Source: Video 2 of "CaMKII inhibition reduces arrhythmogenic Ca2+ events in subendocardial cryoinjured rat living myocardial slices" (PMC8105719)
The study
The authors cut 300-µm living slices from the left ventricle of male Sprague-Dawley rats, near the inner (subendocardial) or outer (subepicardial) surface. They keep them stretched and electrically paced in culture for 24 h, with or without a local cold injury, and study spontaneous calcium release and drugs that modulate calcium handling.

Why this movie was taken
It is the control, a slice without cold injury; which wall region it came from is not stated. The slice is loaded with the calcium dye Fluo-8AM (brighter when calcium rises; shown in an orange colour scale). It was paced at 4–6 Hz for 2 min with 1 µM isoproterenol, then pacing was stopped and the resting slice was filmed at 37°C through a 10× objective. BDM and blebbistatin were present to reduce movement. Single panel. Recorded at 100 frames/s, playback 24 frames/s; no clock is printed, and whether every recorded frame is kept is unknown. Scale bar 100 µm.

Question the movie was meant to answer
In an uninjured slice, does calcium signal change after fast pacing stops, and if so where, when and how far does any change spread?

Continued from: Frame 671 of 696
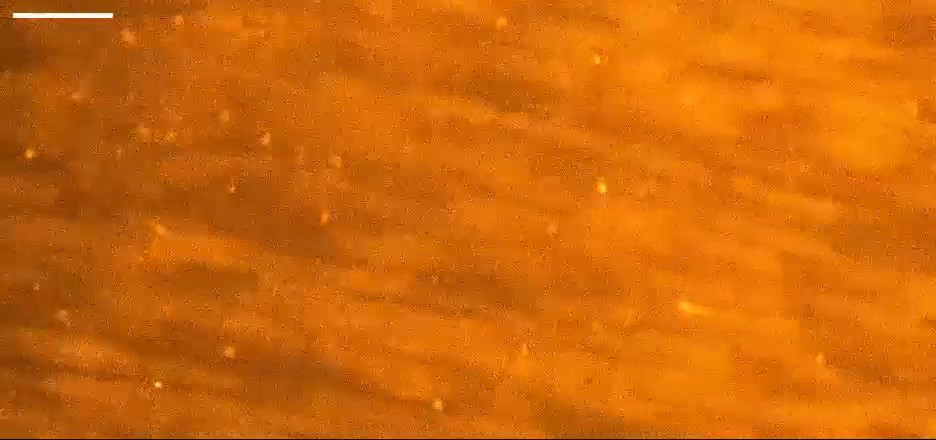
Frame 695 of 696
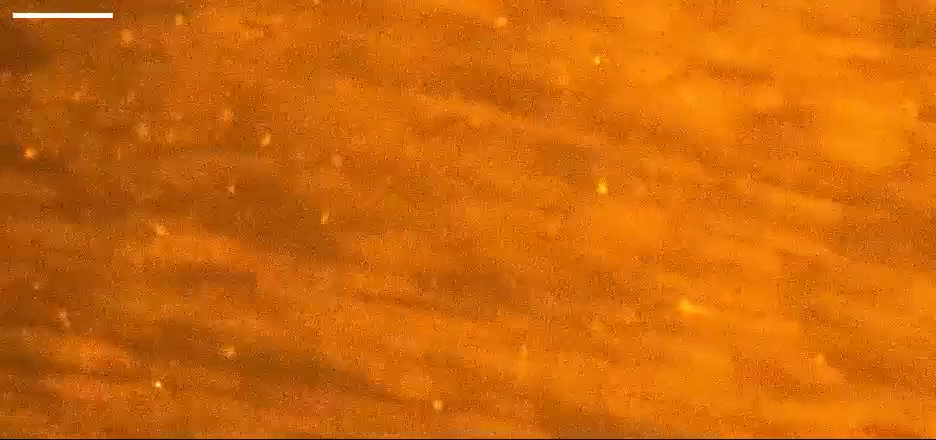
The recording ends with calcium waves finishing rather than with silence. One front in the dim myocyte is still moving toward the dimmer end in the final frames, another is ending at the edge of the field, and the tails of two more fade by about frame 677. No clear new front starts. The whole-field signal shows no synchronous transient and the sheet stays still.

In answer to the question, Fluo-8 does change after fast pacing stops, in two ways. The synchronous transients end and the signal falls below its level between paced beats. Then, after about 90 frames, single myocytes begin spontaneous waves that start at scattered sites, run along one fibre for roughly 50–160 µm and stop, sometimes repeating in the same cell after 300–360 frames.

The paced beats show that these cells and their dye respond, so the failure to beat again is not simple unresponsiveness. Probably release is too scattered for its exchanger current to overcome the electrical load of resting neighbours. Voltage was not recorded, so small depolarisations could still have occurred.

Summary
In rat ventricular muscle, L-type calcium entry opens ryanodine receptors, which release SR calcium; SERCA and the sodium–calcium exchanger then clear it. Isoproterenol and fast pacing should load the SR. Afterwards, leak may stay local, become waves or, through exchanger current and gap junctions, trigger a beat.

The movie opens with ten synchronous Fluo-8 transients, peaking at frames 5 to 117 and about 12.4 frames apart, each with a contraction of about 6–10 µm along the fibres. Their spacing equals 4 Hz if each movie frame spans 20 ms, so probably every second recorded frame was kept and these are the last paced beats. After frame 117 the signal falls with a time constant of about 0.12 s, to about 1% below the troughs between beats. Near frame 205, about 1.8 s after the last beat on this timescale, one myocyte starts a calcium wave. About 35 fronts follow, faint in single frames, up to six or seven at once around frames 360–400. They travel at a median of 2.5 µm per frame, or 125 µm/s, close to the 118 µm/s reported in perfused rat hearts (PMC9842683), which supports the 20 ms estimate. No second beat occurs.

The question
Yes: calcium signal changes after pacing stops. First the whole field settles to a lower resting level. Then single myocytes release spontaneously, from about frame 205 to the last frame, with a lull near frames 545–570. The sites are scattered, mostly in the dimmer half and middle of the field. Each wave usually stays in one fibre and covers about 50–160 µm, and none recruits the sheet. Coupled resting neighbours probably absorb the exchanger current (PMC6062622), but voltage was not recorded. Sparks, deep release and waves in the hazy bright region could be missed. The companion movie of a cold-injured slice shows roughly three times as many wave events per unit of movie time, but its paced beats are also faster, so injury alone cannot be credited. One slice cannot establish what uninjured slices generally do.

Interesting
1. At least six cells fire twice, about 300–360 frames (6–7 s) apart, mostly from the same site and in the same direction. SR refilling to a threshold at a sensitive receptor cluster would explain this; local damage at those sites is an alternative. I am confident of the repeats, less of the cause. Imaging SR calcium directly while slowing SERCA would test it: refilling predicts longer intervals.

2. Two waves in one dim myocyte meet near its middle at frame 273 and vanish. Refractory receptors and a depleted SR behind each front probably stop both. Confidence is high for the meeting. Line-scan imaging with a second stimulus at different delays would measure the recovery time.

3. The strongest wave spreads both ways from one site and covers about 160 µm, so it may cross an end-to-end junction. It could instead lie within one long cell. Confidence is low. A membrane stain would show the borders, and blocking gap junctions would test whether waves pass them.

